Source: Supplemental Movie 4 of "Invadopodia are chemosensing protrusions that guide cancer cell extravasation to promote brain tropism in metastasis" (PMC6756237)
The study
The authors inject human breast cancer cells into the veins of the chick embryo chorioallantoic membrane (CAM), image them live by confocal microscopy, and test what the kinase PAK1 does in invadopodia (invasive protrusions), in exit from blood vessels and in colony formation.

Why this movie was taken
The text cites it with the metastatic colony experiment, in which MDA-MB-231 or MDA-MB-231BR cells with control or PAK1 shRNA were examined 5 days after injection. The file gives no further caption, so the cell line, the shRNA and the time after injection are unsure. Single panel. Green: the cancer cells, probably zsGreen. Red: most likely injected fluorescent lectin, which labels the luminal surface of endothelial cells; in a similar figure of the paper, black is stromal space. 61 frames; whether they are time points or optical sections is not stated. Frame interval and scale not given.

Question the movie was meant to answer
How are the green cells arranged relative to the red-labelled vessels, and do their shape, position or number change across the frames?

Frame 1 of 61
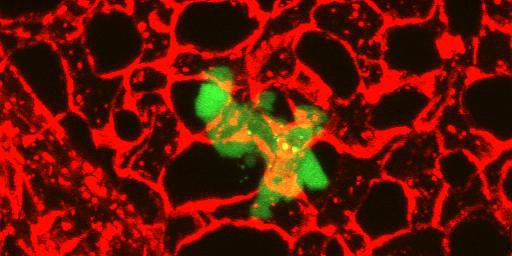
The chick CAM carries a dense capillary bed just beneath its surface, where blood-filled channels encircle unperfused tissue islands (PMC8669669) and normally exchange gas for the embryo. Lectin injected into the blood labels the luminal face of CAM endothelium in similar work (PMC5413977), so the smooth, empty ovals are probably stromal islands, while the speckled spaces between them are probably lumen, with lectin bound to blood cells, debris or wall patches.

Human breast cancer cells injected into a vein lodge in such narrow channels. To leave, a cell must push protrusions between or through endothelial cells; in other work, invadopodia do this by coupling actin-driven force to matrix proteases. The study asks how PAK1, a kinase that regulates actin and adhesion, affects this exit and later growth into colonies.

Here the cancer cells form one compact, branched group across several vessel walls, probably a few cells, though their borders cannot be counted reliably. Part of it follows the channels: the middle units lie between lectin-lined walls, and the right-hand branch, the dimmer uppermost lobe and the lower lobe overlie speckled spaces. Other parts reach into dark, speck-free islands: the brightest lobe, the wedge-shaped lobe, a small knob and a rounded bulge. The group therefore probably straddles lumen and stroma, although cells above or below a vessel would look similar. A faint small body and three tiny reporter-bright puncta lie in the large island beside the bulge, perhaps protrusion tips or shed fragments. Whether these cells are still exiting or already established outside cannot be judged from one frame.

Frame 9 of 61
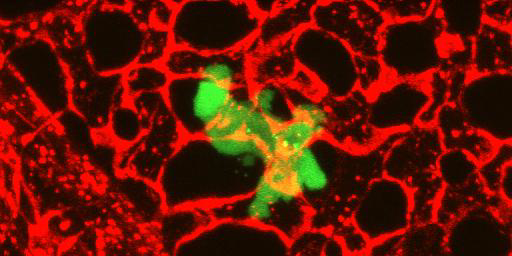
The capillaries around the cancer cells still appear perfused. A ring-like, lectin-marked body, probably a blood cell or clump, appears in the channel beside the wedge-shaped lobe at frame 4; a looser mass lies farther along it at frame 5 and is gone by frame 6. Smaller specks are mixed: roughly half are still in place one frame later, so some are carried and others are probably stuck to the wall. The endothelial walls and empty ovals keep their outlines, which strengthens the reading of speckled spaces as lumen and empty ones as stroma. It also favours time points over optical sections, since stepping through depth should reshape the walls too, although very thin steps are not fully excluded.

The cancer cells, by contrast, hold their place. The same lobes persist with a small drift shared with the vessels, and no cell crosses a wall, divides or leaves, so any migration is too slow to show here. A lectin-bright body over the left-middle cell changes shape without leaving, as if caught against it or its vessel wall. The faint small body stays put, while the tiny puncta beside it shift by a few puncta widths and remain close to the group. Tips of thin protrusions wavering in the stroma would do this; so would shed vesicles held in matrix.

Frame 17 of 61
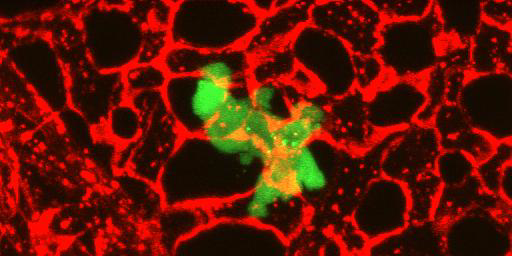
Blood still seems to be moving through the capillary bed around the cancer cells. In the channel beside the wedge-shaped lobe, smeared lectin-bright patches appear at frame 11 and again at frame 14 and are gone by the following frame, as fast-moving cells or clumps would be.

An abrupt change occurs against the group itself. The lectin-bright body that lay over the left-middle cell through frame 10 largely disappears by frame 11, when lectin signal there falls by about a third, leaving one small spot. A bright body appears for that single frame in the gap just above the cell, so a blood cell or clump may have detached and been carried off, though nothing proves the two are the same. A perfused lumen probably runs along or over this part of the group.

The cancer cells stay anchored: every lobe persists and no cell crosses a wall or divides. The faint small body does not change its distance measurably. Of the puncta beside it, one is lost after frame 12 and another dims but remains near the group, perhaps leaving the focal plane.

The wedge-shaped lobe is harder to place than the brightest one, because only a faint boundary separates its dark surroundings from the speckled channel. Those surroundings stay free of specks as bodies pass outside, so stroma remains the likelier reading.

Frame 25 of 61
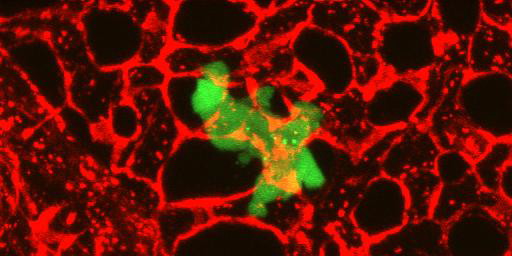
The capillary bed keeps carrying material past an anchored group of cancer cells. In the channel just beyond the wedge-shaped lobe, a large ring-like body spans the passage beside the rounded stromal island at frame 24 only. Farther off, large lectin-bright bodies also come and go within a frame or so: one appears briefly near the edge of the field, and another fills the junction between two stromal islands at frame 25. A banded smear at frame 18 is what a body moving during a line-by-line scan would leave. Fixed walls with such brief visitors further support time points. These may be labelled blood cells or clumps.

Not everything in the lumen flows. One bright body at that junction stays throughout, changing outline only slightly, so it is probably stuck to the endothelium.

The cancer cells keep their lobes and wall contacts, with no visible exit, division or loss; the faint small body persists too, while the last clear punctum below it fades by frame 22. In the right-hand branch, a few fluorescent puncta hold their positions while lectin specks rearrange, so they are probably inside the cell, perhaps reporter-rich vesicles or aggregates.

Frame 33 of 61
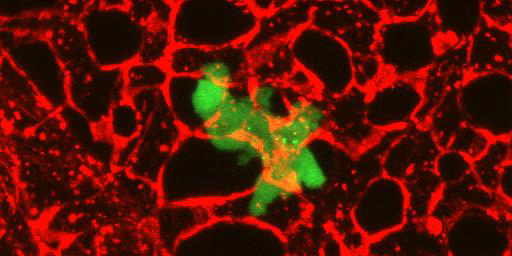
The capillaries keep carrying lectin-marked material past the cancer cells, and individual bodies travel at very different speeds. In one narrow channel well away from the group, a mottled patch with ring-like outlines fills the lumen at frame 28 and is gone by the next frame, probably a blood cell or small cluster passing through. An elongated bright body then appears near the channel's mouth. It becomes more compact but stays almost in place through frame 33, so it has probably caught briefly on the endothelium. A large round body appears at the far end only in frame 33; nothing links it to either of the others, so flow direction stays unknown.

The cancer cells show no such passage. Their lobes, the fluorescent puncta and the faint small body all persist, with no exit, division or loss. Flow continuing around an unmoving group fits firm anchorage, but does not show whether PAK1 is affecting it.

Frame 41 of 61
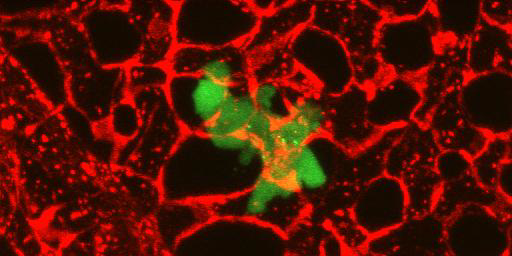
The capillaries stay perfused, and the channel beside the wedge-shaped lobe clearly carries cells. A round, mottled lectin-marked body, probably a blood cell, appears there at frame 34 only, passing outside the dark, speck-free strip that borders the lobe. In the same frame a bright mass fills a vessel junction between the lower lobe and the rounded island, and it too is gone by frame 35. The large round body seen in the farther channel at frame 33 has left by frame 34, while the compact body caught near that channel's mouth stays put for several more frames. Flow past some bodies and adhesion of others therefore go on side by side.

The cancer cells stay anchored, with no exit, division or loss, and the lower lobe keeps about the same width. The rounded outlines within the group become clearer as lectin and reporter signals both weaken, which suggests a slight focus shift or bleaching rather than spreading. In the large stromal island, a reporter-bright punctum is again visible from frame 35 and moves, by frame 41, by somewhat less than the width of the faint small body, staying beside it. It could be the tip of a thin protrusion or a shed vesicle confined by matrix; no stalk is visible.

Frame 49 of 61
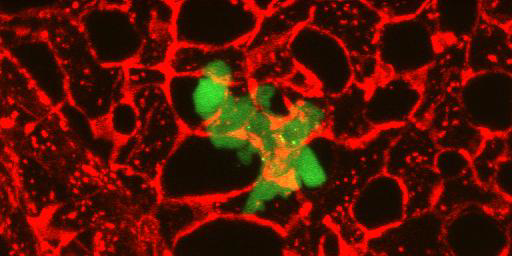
The cancer cell group stays anchored as a whole, but its lower lobe begins to shift. Lying in the channel between two stromal islands, the lobe slides its tip along the far wall, growing more tapered and scalloped, while the brightest and wedge-shaped lobes change little. Slow crawling or protrusion along the lumen would look like this. The vessel wall beneath the tip also shifts, by less than the tip does, so tissue deformation or a small tilt in focus may contribute. No cell exits, divides or is lost. The brightest puncta in the right-hand branch remain close to their earlier places, as vesicles or aggregates inside a stationary cell would.

The capillary bed remains perfused around the group. Beyond it, a dense lectin-bright cluster fills part of the channel above a small stromal island at frame 46 and has gone by frame 47, so it was probably a labelled blood cell or clump in transit. In the neighbouring channel, a loose ring of specks is present at frames 48 and 49; it may be lectin patches on one slowed or caught cell, but could equally be separate particles. A round lectin-bright body rests against the upper margin of the right-hand branch throughout, so material can lodge beside the cancer cells as well as pass them.

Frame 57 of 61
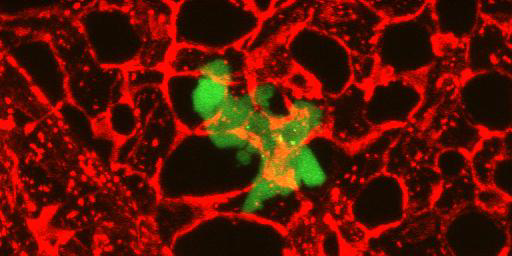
Blood-borne material keeps passing the anchored cancer cells, and some of it now slows in the channel just beyond the wedge-shaped lobe. A loose cluster of lectin-bright bodies, absent at frame 53, fills the passage beside the rounded stromal island at frame 54. It thins by frame 56, but a compact body and several specks remain at frame 57. These are probably labelled blood cells or clumps, some held briefly against endothelium. At frame 57 mottled or ring-like bodies also appear at once in several other channels, so traffic is not confined to one path. In the neighbouring channel, the ring of specks breaks up by frame 52 and later specks group differently, so nothing shows that it was one caught cell. The round body resting on the right-hand branch is no longer there by frame 57.

The cancer cells keep their positions, with no exit, division or loss. The lower lobe's scalloped edge smooths, but its tip stays tapered and keeps its shifted place, creeping slightly farther along the channel. Reporter and lectin signals are recovering over the same frames without the lobe returning, so a simple there-and-back focus change does not explain the shift well, although local tissue movement still might. The faint small body persists, which does not establish fragmentation.

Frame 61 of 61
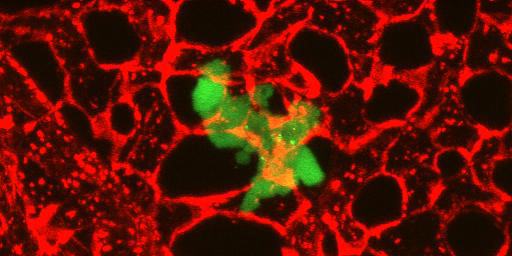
The capillary bed keeps moving some lectin-marked material while holding much of it in place. In the channel beside the small round stromal island, specks become an angular, branched body at frame 60 that is compact again by frame 61, probably a blood cell or clump passing or turning against the wall. By contrast, the small cluster of specks between the wedge-shaped lobe and the neighbouring rounded island keeps nearly the same pattern throughout, as does the compact body nearby. These are probably lectin patches or debris bound to the endothelium.

The cancer cells end the movie as they began, a single branched group anchored across several vessel walls, with no exit, division or loss. The exception to this stillness is the lower lobe, whose leading and trailing edges both move on along the channel; since about frame 33 it has shifted by roughly a third of its own width. The matching edges mean that the lobe leans or crawls rather than spreads, and because it lies over a speckled channel the movement is probably along a vessel rather than out of it. The wall beneath has moved too, though less, so passive deformation may contribute. Some lobes probably lie outside the vessels, but the movie shows neither how they got there nor whether PAK1 was involved.

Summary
The CAM capillary bed is a sheet of blood-filled channels around unperfused tissue islands (PMC8669669); the injected cancer cells sit across several of its walls. At frame 1 they already form a compact, branched group. Its middle units and some lobes follow the channels, while other lobes reach into dark, probably stromal islands. Lectin-marked bodies, probably blood cells or clumps, come and go within one or two frames in nearby channels (around frames 4–5, 11, 14, 24–25, 28, 34, 46 and 54–57), so blood probably keeps flowing. About half of the small specks stay in place from one frame to the next, and some longer, probably stuck to endothelium. These brief passages beside a lasting vessel pattern favour time points over optical sections. A lectin-bright body over the left-middle cell largely disappears between frames 10 and 11. The group stays anchored through frame 61, with no visible exit, division or loss. Only the lower lobe shows a clear net shift: from about frame 37 it moves along its channel by roughly a third of its width, without broadening. The wall beneath moves less, and signal strength recovers while the lobe does not return, so slow crawling is plausible, though local tissue deformation is not excluded.

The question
Partly answered. The cancer cells form one cluster spanning several vessel walls. The brightest lobe, inside a walled, speck-free space in frames 1–61, is the best candidate for an extravasated portion; a small knob and the bulge beside the faint body also enter dark islands. The wedge-shaped lobe probably does too, because its surroundings stay dark and speck-free, but its far boundary is faint. The lower lobe, the right-hand branch and the dimmer uppermost lobe overlie speckled channels and may still be in or against lumen. Position is otherwise stable apart from drift shared with the vessels, and shape changes mainly in the lower lobe (compare frames 33, 49 and 61). No cell is seen to be gained or lost, but unclear borders prevent a count. In other CAM work, reduced motility gives compact colonies (PMC6551637), but one group without a control cannot show this. Depth, elapsed time and PAK1 status are unknown, so neither the act of extravasation nor PAK1's role is shown.

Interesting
1. Lectin lines separate rounded units in the group's middle. Cancer cells may fill capillary segments between endothelial walls, endothelium may wrap them, or lectin may bind their own surfaces; low confidence. Test with depth stacks, an independent endothelial marker, and lectin on the same cells in culture.

2. Material passes close to the group, including a probable blood cell beside the wedge-shaped lobe at frame 34. The cells may occupy vessel walls without blocking local flow, which would keep nutrients coming. Moderate confidence in nearby flow, low that it is unobstructed. Test with injected fluorescent dextran or beads, comparing speeds here and in cell-free channels.

3. Tiny reporter-bright puncta lie in the large stromal island beside the faint small body in frames 1–21 and again around 35–45. They shift position from frame to frame yet stay near the group, while the faint body keeps its place. They could be tips of thin protrusions or shed vesicles held in matrix; low confidence. Test with a membrane reporter, an actin or invadopodium marker, and repeated depth stacks, which would also show whether the lower lobe truly crawls.

